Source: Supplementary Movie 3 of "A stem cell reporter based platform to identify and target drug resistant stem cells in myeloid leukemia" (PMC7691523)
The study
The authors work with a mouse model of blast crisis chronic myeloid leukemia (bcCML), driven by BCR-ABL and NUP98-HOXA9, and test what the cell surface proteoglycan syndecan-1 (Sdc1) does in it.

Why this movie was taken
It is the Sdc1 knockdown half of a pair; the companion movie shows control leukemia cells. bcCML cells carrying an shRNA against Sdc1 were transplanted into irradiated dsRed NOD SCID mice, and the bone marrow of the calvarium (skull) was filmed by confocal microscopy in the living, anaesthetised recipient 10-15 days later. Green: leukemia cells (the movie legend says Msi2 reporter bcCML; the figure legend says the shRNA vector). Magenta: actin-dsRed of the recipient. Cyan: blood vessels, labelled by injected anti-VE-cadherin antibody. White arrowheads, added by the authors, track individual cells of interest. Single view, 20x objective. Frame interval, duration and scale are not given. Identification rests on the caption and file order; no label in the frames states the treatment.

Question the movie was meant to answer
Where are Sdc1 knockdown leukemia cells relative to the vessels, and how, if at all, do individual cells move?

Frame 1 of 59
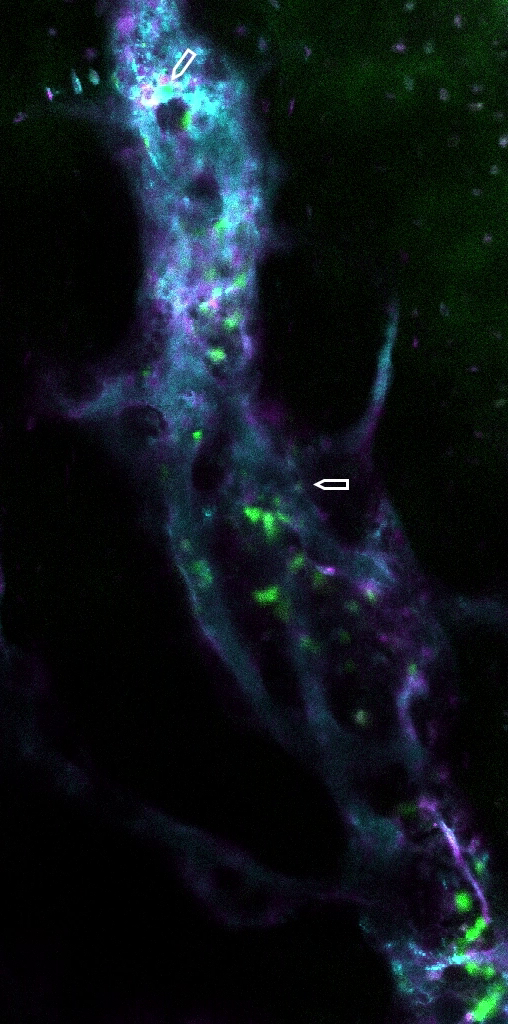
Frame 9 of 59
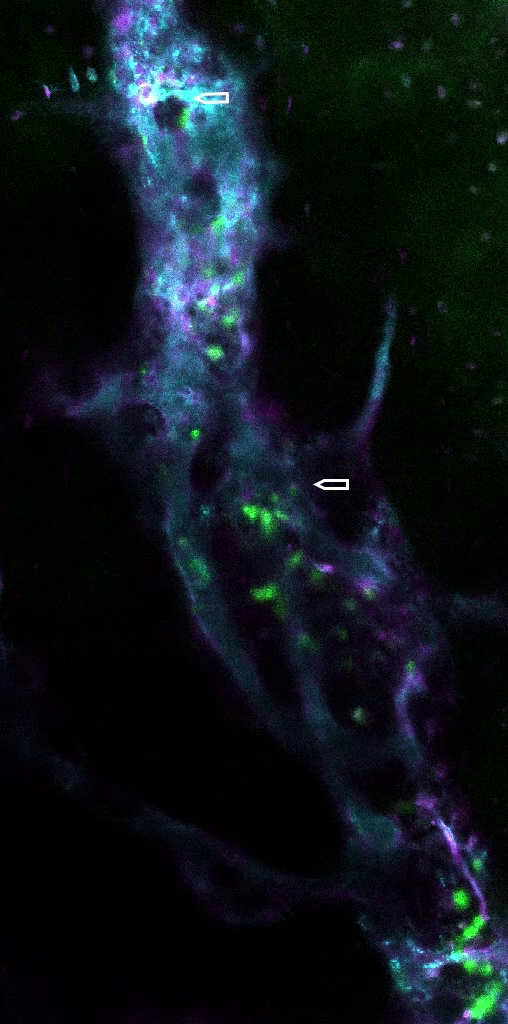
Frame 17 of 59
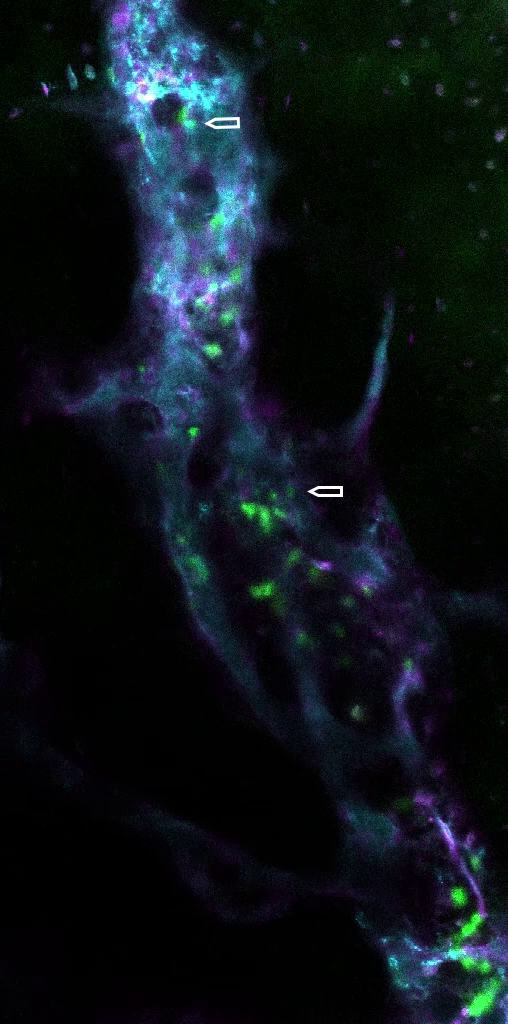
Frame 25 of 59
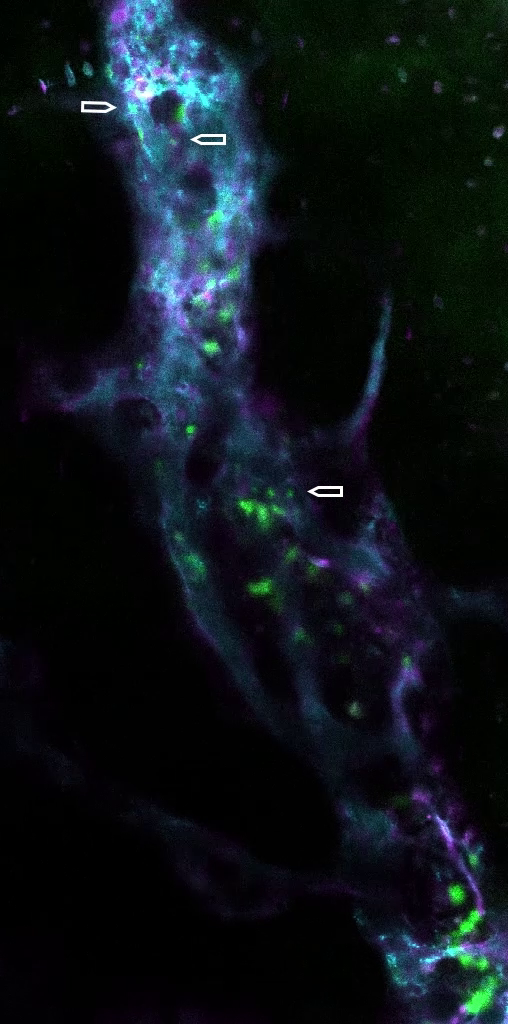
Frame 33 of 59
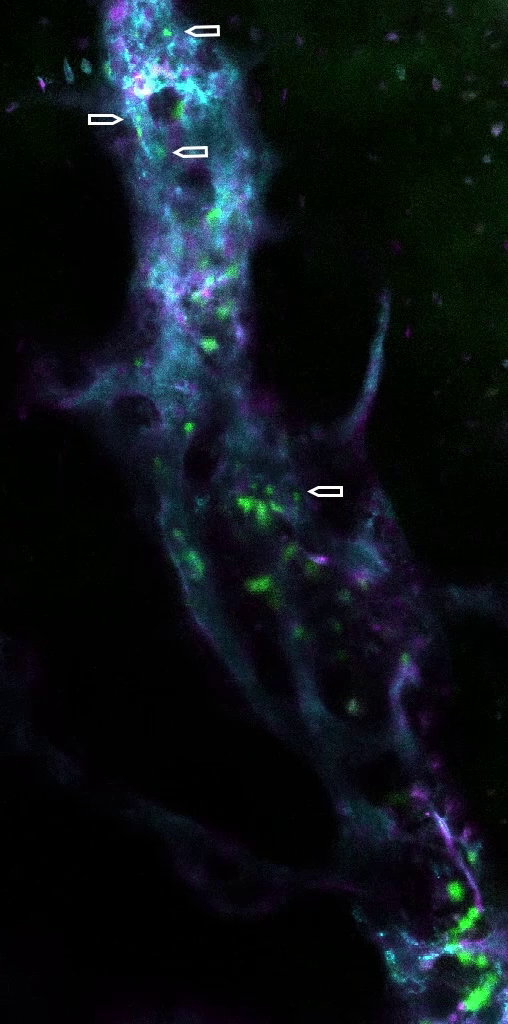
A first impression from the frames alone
The moving cells carry less reporter signal than most anchored cells, so they could be cells with the weakest knockdown. The tracked bodies in the upper marrow, the lower creeping cell and the quick lower traveller are mostly small and dim, while the brightest leukemia cells do not change place. The figure legend says the signal comes from the shRNA vector. If so, dim signal could mean little vector and more remaining syndecan-1, so the few movers might be escapees from knockdown. If the signal is the Msi2 reporter, as the movie legend says, the same pattern would instead suggest that Msi2-low cells move more. The two readings predict different things and the background does not settle which applies. Depth, cell size and partial sectioning also dim a cell, and the first tracked cell varies in brightness, so the link is only a hypothesis.

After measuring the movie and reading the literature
Moving leukemia cells look dimmer, cause unproven
Four of the five marked moving leukemia cells in this knockdown movie are dimmer than the typical anchored cell, but the gap is not significant, mostly reflects large bright anchored bodies, and changes within single cells, so it does not show that movers escaped the knockdown.

Neither test that would settle the question can be run here: there is no z-stack to correct brightness for depth, and no syndecan-1 measurement on any tracked cell.

What is seen is a partial match to the first reader's description. Four of the five tracked cells are dimmer than the median of 39 anchored green bodies, and movers are smaller (p=0.048) with less total signal (p=0.039). Peak brightness itself does not differ significantly (p=0.11). The fifth mover is near-saturated both while moving and after it stops. The ten brightest anchored bodies stay put.

Most of the gap comes from large anchored bodies. Against the 13 of similar size, peak and total signal are not distinguishable (p=0.63 and 0.70). That null is weak: four of five movers still fall below the size-matched median, and the test would find twofold dimming only 61% of the time. Against mid-sized bodies, movers are dimmer at p=0.041. A real, modest difference therefore remains possible.

Brightness is also unstable in some movers. The creeping cell changes threefold and the quick traveller 4.6-fold, more than expected from expression alone in so few exposures (inference). Movers vary more than size-matched anchored bodies (p=0.019), though some dim anchored bodies vary as much as movers A and B. Passage through a thin optical plane is the simplest cause, but it was not measured.

In the control movie, none of six marked sightings is dim; all lie at the 62nd-86th percentile. This argues against a general rule that moving leukemia cells look dim, but would also fit an effect confined to knockdown cells. Display settings and vessels differ, so it decides little.

The figures help with the meaning of the green. Fig. 6a, 6c, 6g and Fig. 7a treat it as the shRNA vector, against the Msi2 wording in the movie description. They also show that knockdown is incomplete: mRNA remains at about 0.56 of control. About 4% of vector-positive cells are Sdc1-positive in femur and about 32% in spleen, the latter from very few events, with control cells also Sdc1-richer in spleen (ratios mine). No rise of Sdc1 at lower GFP is visible in the femur cluster. Escapees may exist, but low GFP does not visibly mark them.

The paper reports slower, fewer knockdown cells and no brightness-motility analysis. Uneven leukemia motility is known (PMC6446728). I hold size, sectioning and selection of five cells to be the likelier reading, at about 65%, and the escapee reading to be unsupported rather than refuted.

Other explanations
1. Weak-knockdown escapees move (about 12%).
For: knockdown is incomplete. mRNA in the cells used for imaging was still about 0.56 of control (Supplementary Fig. 4a). In Fig. 6g, Sdc1+ cells are 0.81 of 21.2 (about 4%) of vector-positive cells in femur and 0.53 of 1.64 (about 32%) in spleen (ratios mine, one representative plot each). Movers are not dim in the control.
Against: in femur about 96% of vector-positive cells are Sdc1-low in one compact cluster, with no visible rise of Sdc1 at lower GFP (by eye). Spleen events are very few, and shCTRL cells are also richer in Sdc1 there (63% vs 53%). Mover C is bright. No Sdc1 was measured on any tracked cell.

2. Msi2-low cells move (about 3%).
For: the movie legend says Msi2 reporter.
Against: Fig. 6a, 6c and 6g and Fig. 7a make the green the shRNA vector. Added reporter signal is not excluded.

3. Movers are truly smaller cells, or host cells or debris carrying green (about 15%).
For: mover areas 54-86 px vs anchored median 126.
Against: 13 of 39 anchored bodies are as small. No z-stack or lineage marker.

4. Bleed, bleaching, drift alone (about 5%): corrected or small, but vessel light around A-C is strong and unmixing is approximate.

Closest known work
PMC7691523 (source, opened) is nearest: same cells, lower mean velocity on knockdown, flow of Sdc1 against vector GFP. It has no per-cell brightness-motility comparison.

PMC6446728 (passages opened): calvarium imaging of MLL-AF9 AML with heterogeneous migration; same kind of uneven motility, no shRNA or reporter-brightness test.

PMC6158313 (passages opened): mDia1 shRNA in BCR-ABL B-ALL reduces migration and spleen colonisation; population level only in the passages read.

PMC7336645 and PMC11466647: search abstracts only. Searches on vector GFP against knockdown and on escape (22, 23, 30) gave no direct match.

Left as new: only an untested question, whether residual-Sdc1 cells are the movers.

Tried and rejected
A backward track of D locked onto a static body and was replaced. A threshold-only set of 78 blobs (p=0.74) mixed in vessel texture and was replaced by 39 pure-green bodies. Movers had first been measured with two slightly different background rules; a check repeats all five with one rule and leaves out A's and B's frames beside the bright wall. Early A (f1-21) could not be separated from its surroundings. An unfiltered control comparison gave movers brighter than static (p=0.006), but its static set included texture. Fig. 6g could not be digitised.

